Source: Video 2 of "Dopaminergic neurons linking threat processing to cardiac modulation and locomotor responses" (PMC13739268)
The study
The authors use air puffs as a mechanical threat to adult Drosophila, record heartbeat and behaviour, and look for neurons that connect threat to the heart.

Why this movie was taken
It is an example from the heartbeat-only assay. The Hand enhancer drives GFP (green) in cardiomyocytes; pericardiocytes are also green. The live fly is glued by its ventral side to a glass slide, and the heart chamber nearest the thorax (conical chamber) is imaged from the dorsal side through intact cuticle by confocal microscopy (10x objective, 24 images per second). The paper describes two rows of small cardiomyocytes and a pair of large pericardiocytes in such images; the distance between the two rows changes between diastole and systole. Air puffs are blown at the head from the front: ten puffs of 0.5 s, one per second, 20 mL/min in this assay. Single panel; red text "PUFF ON" in the black band above the image marks the stimulus. Playback is slowed to 0.25 of the original file. No clock or scale bar is seen in the two frames supplied.

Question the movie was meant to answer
Does the heartbeat differ between the periods without and with air puffs, and if so, how?

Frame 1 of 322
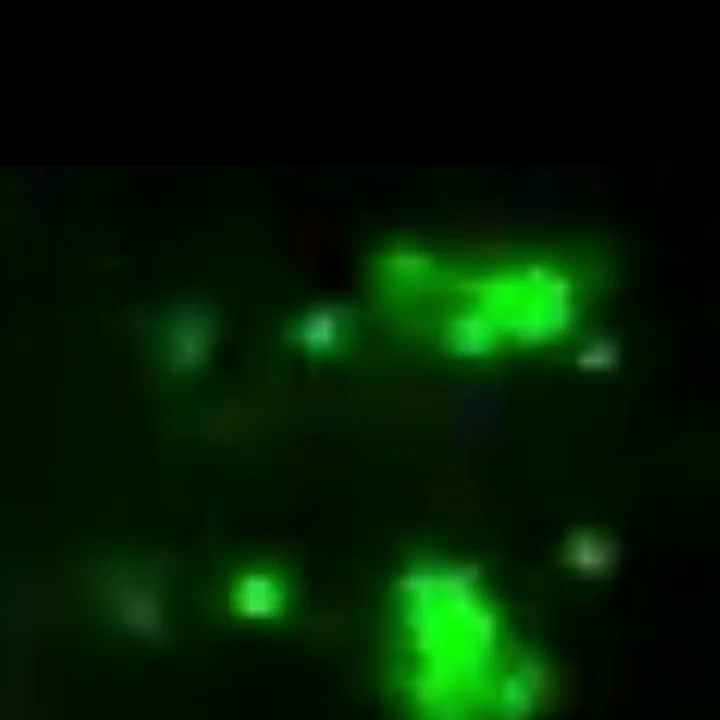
The fly's heart is a muscular tube under the dorsal cuticle, and here its chamber nearest the thorax lies between two facing rows of cardiomyocytes. Hand-driven GFP marks these cells as small, separate spots, probably because the reporter is concentrated in their nuclei, so the contractile walls and the hemolymph-filled lumen between the rows stay dark. The two much larger, brighter bodies, one beside each row, fit the pair of pericardiocytes, nephrocyte-like cells that filter hemolymph and do not drive the beat.

From other work, the beat is myogenic: cardiomyocytes generate and pass on their own rhythm, with calcium entry triggering contraction. Systole draws the rows together and expels hemolymph; diastole lets them separate as the chamber refills. The adult heart also reverses its pumping direction periodically, and nerve endings and circulating peptides or amines can change its rate. The experiment asks whether a threat sensed at the head reaches this pacemaking system and alters the beat.

No puff is marked, so the heart is in its unstimulated state. The rows stand well apart across a wide dark gap, which suggests a filled chamber near diastole, but one frame gives neither phase nor rate; the coming frames must show how far the rows close.

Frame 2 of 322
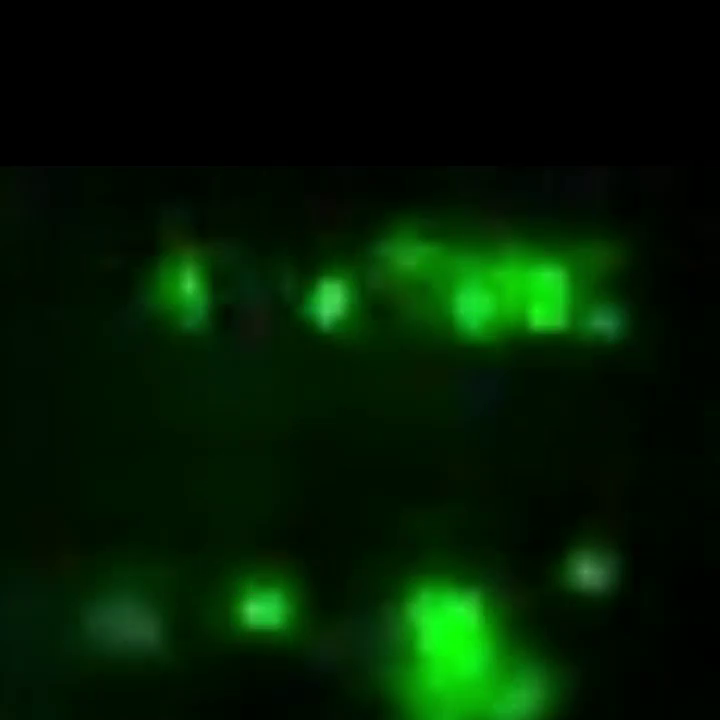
The conical chamber is relaxing and refilling. The two cardiomyocyte rows move apart in opposite directions, widening the gap between facing cells by about a sixth to a quarter. A shift of the whole fly would carry both rows the same way, so this is wall motion, although the larger excursion of one row could include a little body movement. My earlier reading of near-diastole was premature: the chamber was still partly closed then.

Such a large change between neighbouring frames fits early, fast diastole. In other work on fly hearts, calcium is cleared from the cytosol, the myofibrils let go, and elastic recoil with the pull of the alary muscles opens the tube so hemolymph can enter. The pericardiocyte beside the more mobile row shifts less than the cardiomyocytes next to it, as expected of a non-contractile neighbour. The brightening of some cardiomyocytes probably reflects movement into focus, not new GFP.

No puff is marked, so this is spontaneous beating; rate remains unknown.

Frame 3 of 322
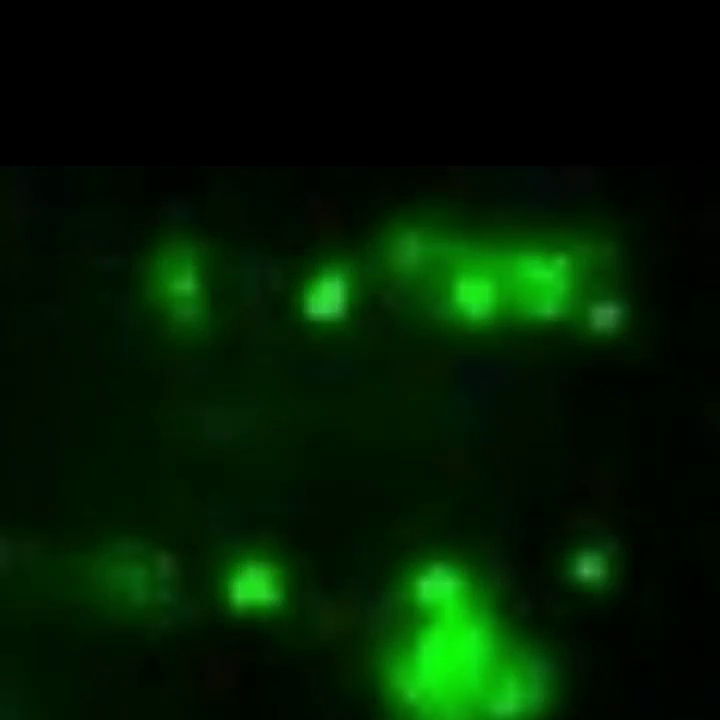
The conical chamber has stopped widening and is starting to narrow, probably the onset of systole. In the more mobile row, most cardiomyocytes swing back toward the lumen, while the facing row drifts slightly the same way, so a small body shift is mixed in. The net closure is only about 5 to 15% between facing cells, and the pair at one end keeps almost the same spacing. Frame 2 was therefore probably near full opening rather than early in diastole.

One cardiomyocyte that overlapped the pericardiocyte now separates from it on the lumen side, while the large cell does not follow. This supports the view that the muscle wall moves past a non-contractile neighbour.

Underneath, calcium has probably begun to re-enter the cardiomyocytes and engage their myofibrils. The uneven closure could be a wave travelling along the tube or unequal attachment; two frames cannot tell. No puff is marked, so this remains baseline beating.

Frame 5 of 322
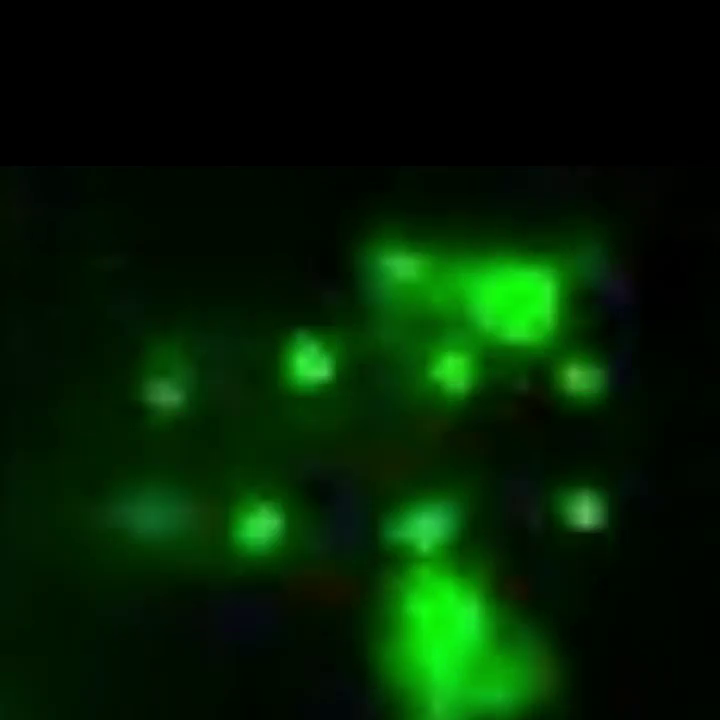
The conical chamber is in strong systole and ejecting hemolymph. Both cardiomyocyte rows move toward the lumen, cutting the gap between all four facing pairs to about half its previous width, most at the end that is more open to the abdomen or thorax (orientation unclear). Opposed movement means wall contraction, not body shift. The closure takes about one image step, roughly 40 ms if the stated acquisition rate applies, much faster than the small narrowing before it.

Underneath, a calcium rise has probably spread through the electrically coupled cardiomyocytes, so their largely circular myofibrils shorten almost together. A travelling wave could still be hidden within one image interval, but the unevenness in my last note is now minor.

The pericardiocytes also move inward, but less than the cardiomyocytes, which separate from them. They are therefore pulled passively rather than fixed in place, probably through the matrix linking them to the heart. No puff is marked, so this is a spontaneous beat.

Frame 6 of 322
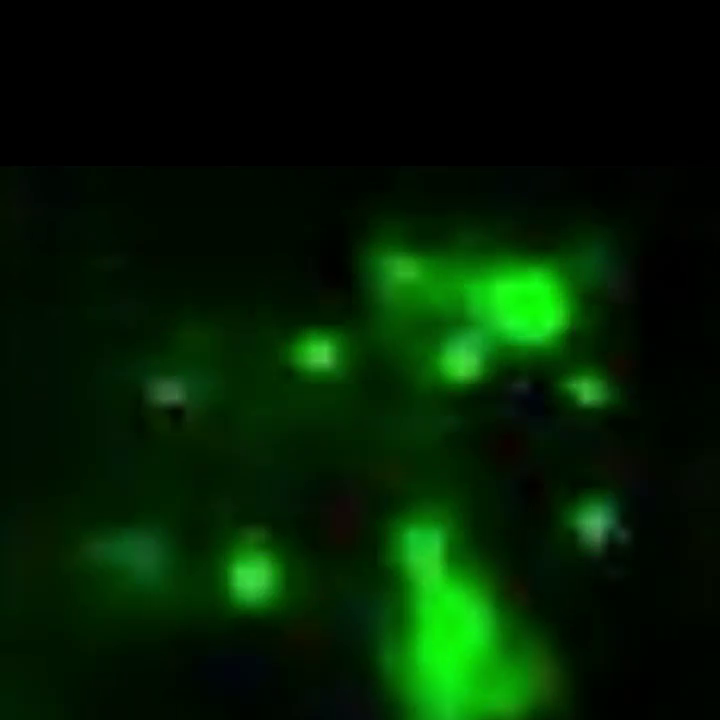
The conical chamber has passed peak systole and is beginning to refill. Three of the four facing cardiomyocyte pairs separate by roughly a quarter to two-fifths, with most of the movement in the more mobile row. One of its cells is pushed back against its pericardiocyte. The pair at one end moves sideways together and hardly separates, so a small body shift is mixed in, but it cannot explain the widening elsewhere. The gap has not regained its pre-systolic width, so relaxation is partial.

Closure therefore gives way to reopening within about one image step, making systole brief. Underneath, cytosolic calcium is probably falling as pumps and exchangers clear it, releasing the myofibrils while elastic recoil and alary muscles draw the wall outward and hemolymph enters. I was too quick to call unevenness minor: the lagging end may relax later or be more tightly anchored, and this interval cannot separate the two.

No puff is marked, so this remains baseline beating.

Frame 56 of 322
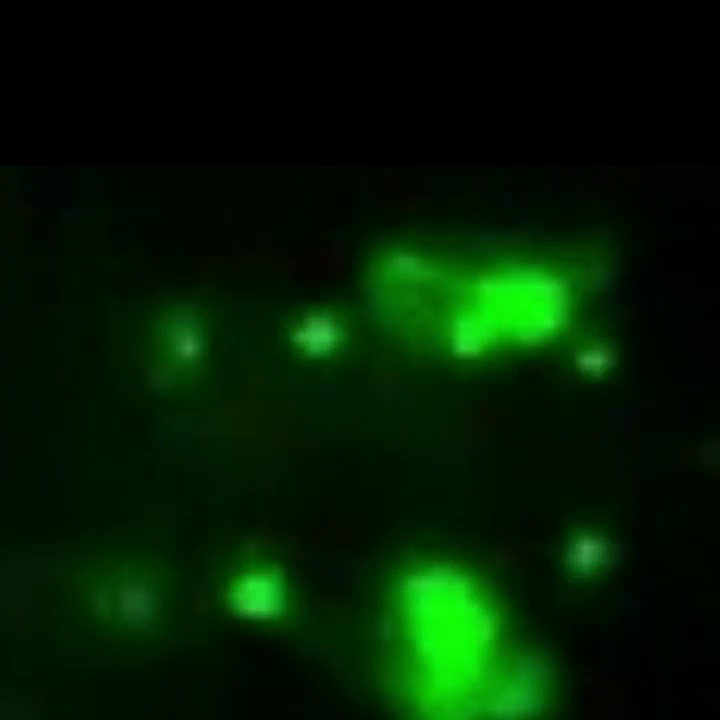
The heart still beats strongly with no puff marked, so this later beat extends the baseline. The conical chamber closes from full diastole to about half width or less, then regains roughly three-quarters to four-fifths of its opening within one image interval, with filling slower near the end. This fits rapid release of the myofibrils followed by gentler elastic and alary-muscle stretch. Systoles recur every four or five distinct images throughout this stretch (about one file frame in five repeats the one before it), which is about 5.4 beats per second at 1/24 s per image, and no cycle is skipped.

Closure spans two intervals here, so my "one image step" was probably too short. The cardiomyocyte pair beyond the pericardiocytes narrows little at first, while the opposite end closes by about a third, then catches up. The same order holds in each beat of this stretch, so calcium activation probably travels toward that pair, though unequal loading remains possible. Since all pairs reopen substantially, tight anchoring of one end is less likely. The pericardiocytes still move less than the muscle wall.

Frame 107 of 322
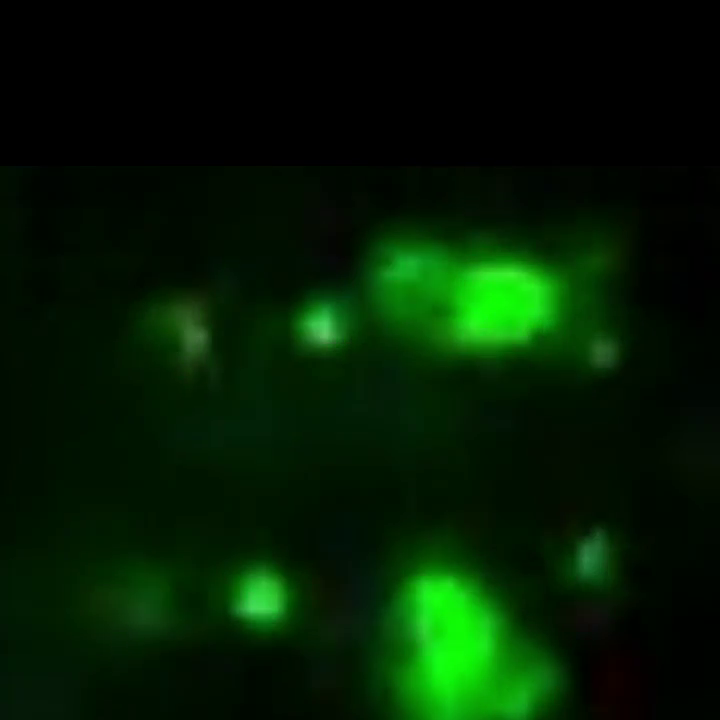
The heart holds its unstimulated rhythm. With still no puff marked, the conical chamber closes from full diastole to about half width, then regains roughly two-thirds to three-quarters of the lost width in one interval. This matches the stroke in my last note, so neither contraction strength nor relaxation shows a clear drift.

The uneven closure also recurs. The cardiomyocyte pair beyond the pericardiocytes narrows by only about a fifth while the neighbouring pair at the opposite end narrows by about a third, and then it closes further. The lag falls on the same side in all nine beats since my last note, which suggests activation keeps running toward that pair, with no sign that conduction has reversed, although a stiffer or more loaded end could also lag each time. From other work, gap-junction coupling would carry such a wave.

Every cycle again lasts four or five distinct images, with no pause or skipped beat. The rate is about 5.3 per second, close to the earlier stretch, so the resting pacemaker is regular enough that a single lengthened cycle would stand out.

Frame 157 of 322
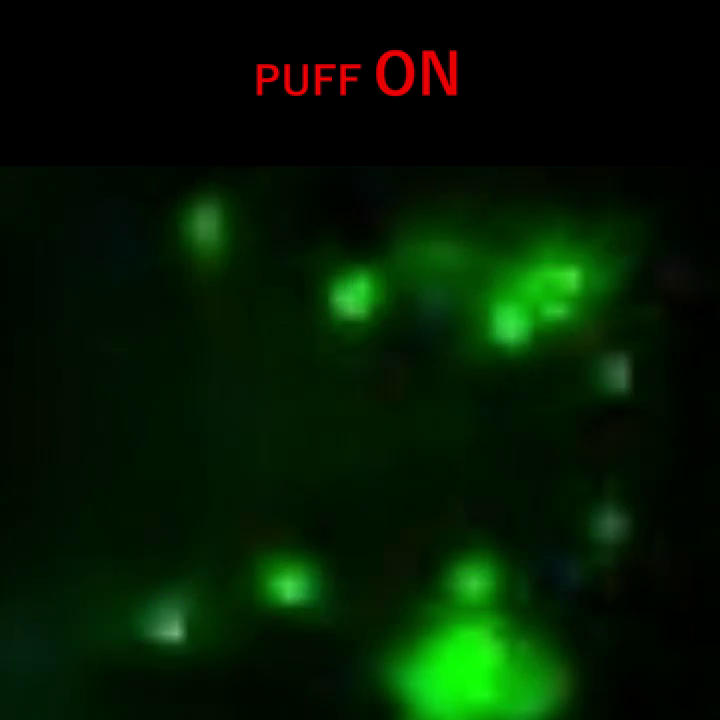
During the puffs the heart fills for longer and then contracts from the opposite end. Up to the label the beat stayed regular, and every baseline systole began at the open end. "PUFF ON" appears just after a systole (frame 151), and the conical chamber then widens for about five distinct image steps without closing, roughly a whole baseline cycle. The open-end cardiomyocyte pair ends about 40% further apart than in baseline diastole, but the pair beyond the pericardiocytes only about 5%. The chamber has therefore probably taken in extra hemolymph, chiefly at its wide end.

The cardiomyocyte pair beyond the pericardiocytes, which lagged at baseline, now closes by about two-fifths while the opposite end narrows by only about 15 to 25%. This weakens my fixed-stiffness explanation and favours a reversed activation wave. Because the chamber tapers toward the pericardiocyte end, that end is probably posterior, so the beat would have switched from retrograde to anterograde.

A neural or peptide signal may have silenced the former pacemaker and let another take over. The timing fits a puff effect, but spontaneous reversals are known in flies, and one beat cannot prove cause or a sustained slowing.

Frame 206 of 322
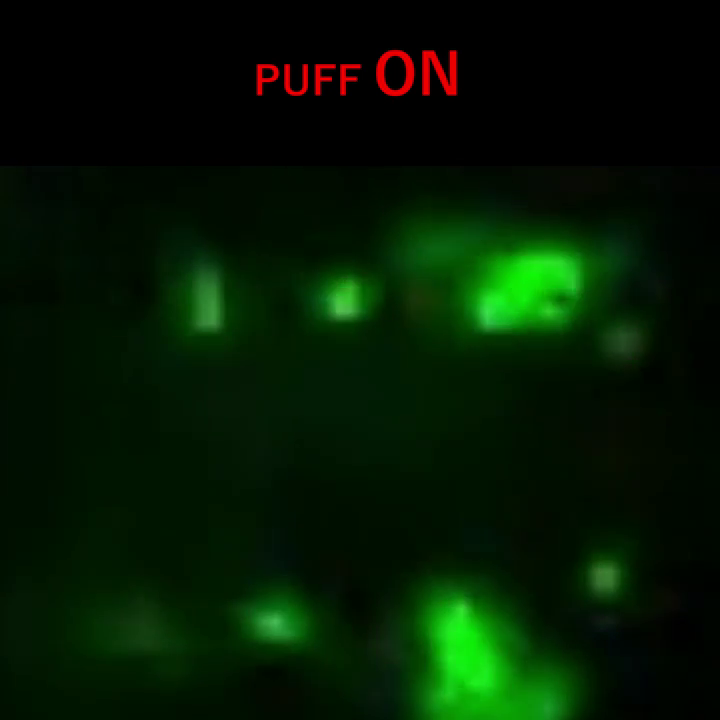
Under the puffs the heart now switches repeatedly between two patterns, so the pause in my last note was not a single event. The reversed beat begun there is followed by two more that start at the pericardiocyte end, at near-baseline or shorter intervals. Two beats then start at the open end again. At about frames 180–186 the chamber pauses a second time and overfills much as before, and three more reversed beats follow. This second pause begins about one second after the first, the stated interval between puffs, although individual puffs are not marked.

The present beat has returned to the open end after a slightly long filling of about six distinct images between systoles. The open end and middle narrow by about two-fifths or more while the cardiomyocyte pair beyond the pericardiocytes narrows by about a third, then catches up. The rows still close to about half width or less and most of the opening returns in one interval, so contraction and relaxation look intact.

In other work, the conical chamber is a putative pacemaker for retrograde flow (PMC4087024). A brief loss of its drive could explain each pause and let a posterior pacemaker lead for a few beats. Repetition at this spacing favours a response to individual puffs, but spontaneous alternation is not excluded.

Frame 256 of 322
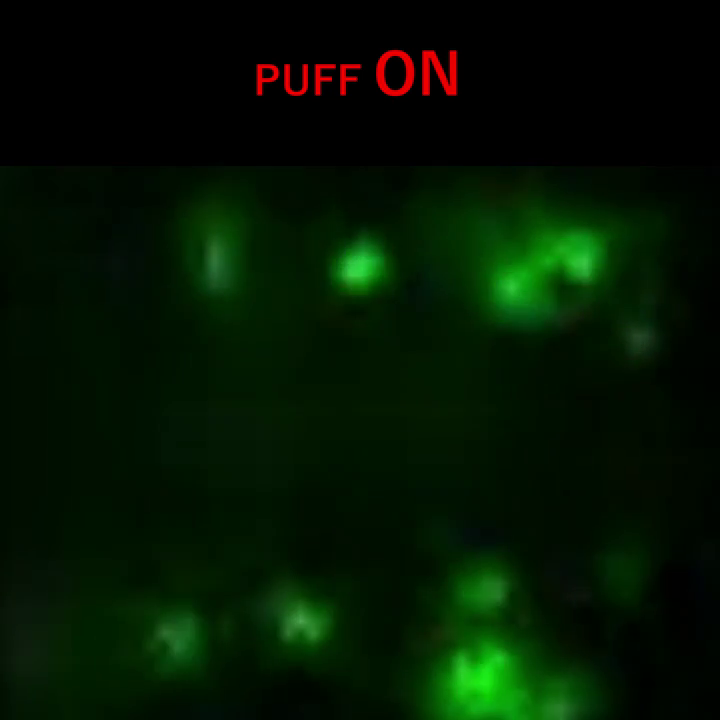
The heart keeps alternating between pauses and short runs of reversed beats. After another long filling (about frames 206–212) four beats in a row start at the pericardiocyte end. A further pause (about 231–236) ends in a beat that starts at the open end, and a third, soon after (240–246), leads into the reversed run now in progress. Each pause makes a cycle of seven or eight distinct images, against four or five at baseline, while beats within a reversed run follow one another at baseline or slightly shorter intervals.

In the current run the cardiomyocyte pair at the pericardiocyte end closes by about 45% while the pair at the open end narrows by only about a quarter; then the pericardiocyte-end pair reopens as the open end closes to less than half its width. Relaxation follows the same order as contraction, so a travelling wave fits far better than one stiff end. In the current frame the pericardiocyte side is narrowing again while the open end still widens, probably the next wave starting.

Probably a caudal pacemaker takes over when the anterior one falls silent, with calcium passing through coupled cardiomyocytes toward the thorax. One pause ended without a reversal, so silencing and takeover are linked but separable. Two pauses within about half a second do not fit exactly one pause per puff.

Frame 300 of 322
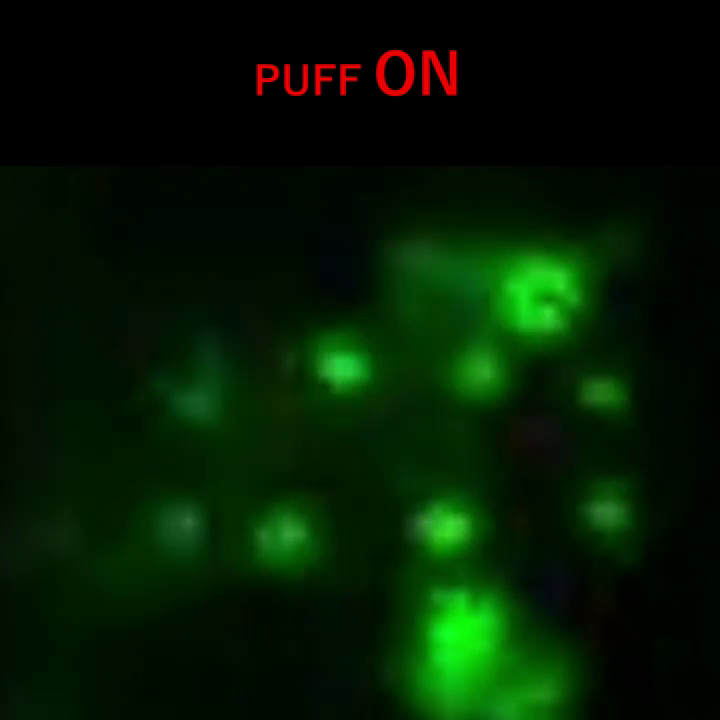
The heart has returned to contracting from the open end, at about its baseline pace, after a stretch that was less regular. The reversed run ended, and two long fillings followed (about frames 258–265 and 267–273, cycles of six and eight distinct images), both ending in beats from the open end. A single reversed beat then came at about 281–282, and the last three beats all start at the open end, four or five images apart. Early in the present systole the open-end cardiomyocyte pair closes by roughly a third, while the pair beyond the pericardiocytes closes by only about an eighth. One interval later the tracked pairs stand at about 35 to 50% of their full opening, so the stroke is intact.

Direction therefore changes in runs of one to four beats, rather than alternating beat by beat. Five runs of reversed beats have occurred since the label appeared, starting about 25 to 35 file frames apart, roughly once per second as the puffs are stated to do; every baseline beat began at the open end. Anterior and caudal pacemakers are probably competing, with neural drive to the anterior one perhaps withdrawn around each puff. The last reversal was brief and came without a long pause, which could be weakening of the response or chance. This is the last heart image under the label, so recovery is not shown.

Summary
The fly heart is a muscular tube paced by its own cardiomyocytes. Calcium presumably couples excitation to wall contraction, and elastic recoil with alary-muscle pull refills the chamber. No clock is shown; about every fifth file frame is a repeat, so frames 1–150 hold 120 distinct images, about 5 s at 24 images per second. "PUFF ON" appears at frame 151 and the heart is seen for another 5 s, to frame 300.

Before the label the heart beats 27 times at regular intervals of four or five images (about 5.4 per second), with rapid closing, fast reopening and slower final filling. Every one of these contractions starts at the open, probably anterior, end.

In the puff period it beats 23 times. Eight cycles stretch to six to eight images, which never happens at baseline. The first such pause begins as the label appears; the chamber overfills, its open end reaching about 40% beyond baseline diastole, and the next systole starts at the opposite end. Runs of one to four reversed beats then come and go five times, separated by beats from the open end. Strong contraction and relaxation persist, so pacing changes more than muscle strength.

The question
Yes, in this fly. The heartbeat is regular before the puffs and slower and irregular during them: about 5.4 falls to 4.6 beats per second, roughly 15%. The slowing is not an even lengthening of every cycle. It comes from repeated diastolic pauses, while reversed beats within a run follow at baseline or shorter intervals. The chamber also fills wider, by about 17% on average at the open end but only 6% beyond the pericardiocytes.

One fly, without a no-puff control or recovery period, cannot separate threat from mechanical disturbance or spontaneous reversal. Individual puffs are not marked, so latency to each puff cannot be measured.

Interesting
1. Pauses and reversals recur at about the puff interval. Reversed runs begin near frames 157, 187, 212, 247 and 281, on average one second apart, and four of the five follow a cycle of seven or eight images. This could mean brief inhibition of the leading pacemaker per puff. Confidence is moderate: there are only five runs, and extra pauses near frames 231–236, 258–265 and 267–273 led to no reversal. Record puff timing and vary the interval.

2. The contraction wave changes direction in bouts. Fourteen of 23 puff-period beats start at the pericardiocyte end, against none of 27 before. This suggests that a caudal pacemaker takes over when the anterior one falls silent. Direction within beats is clear; which end faces the head is inferred from the taper. Test with calcium imaging along the whole heart, sham puffs, and silencing of nerves to the conical chamber.

3. The heart shifts along its axis toward the pericardiocyte end. The shift builds over about two seconds of puffs, to about a tenth of the chamber width, and only partly recedes by frame 300. Sustained abdominal muscle tone or air pressure could do this, and stretch might itself alter pacing. The shift is clear, its cause uncertain. Track cuticle landmarks, block body muscles, and compare head with abdominal puffs.

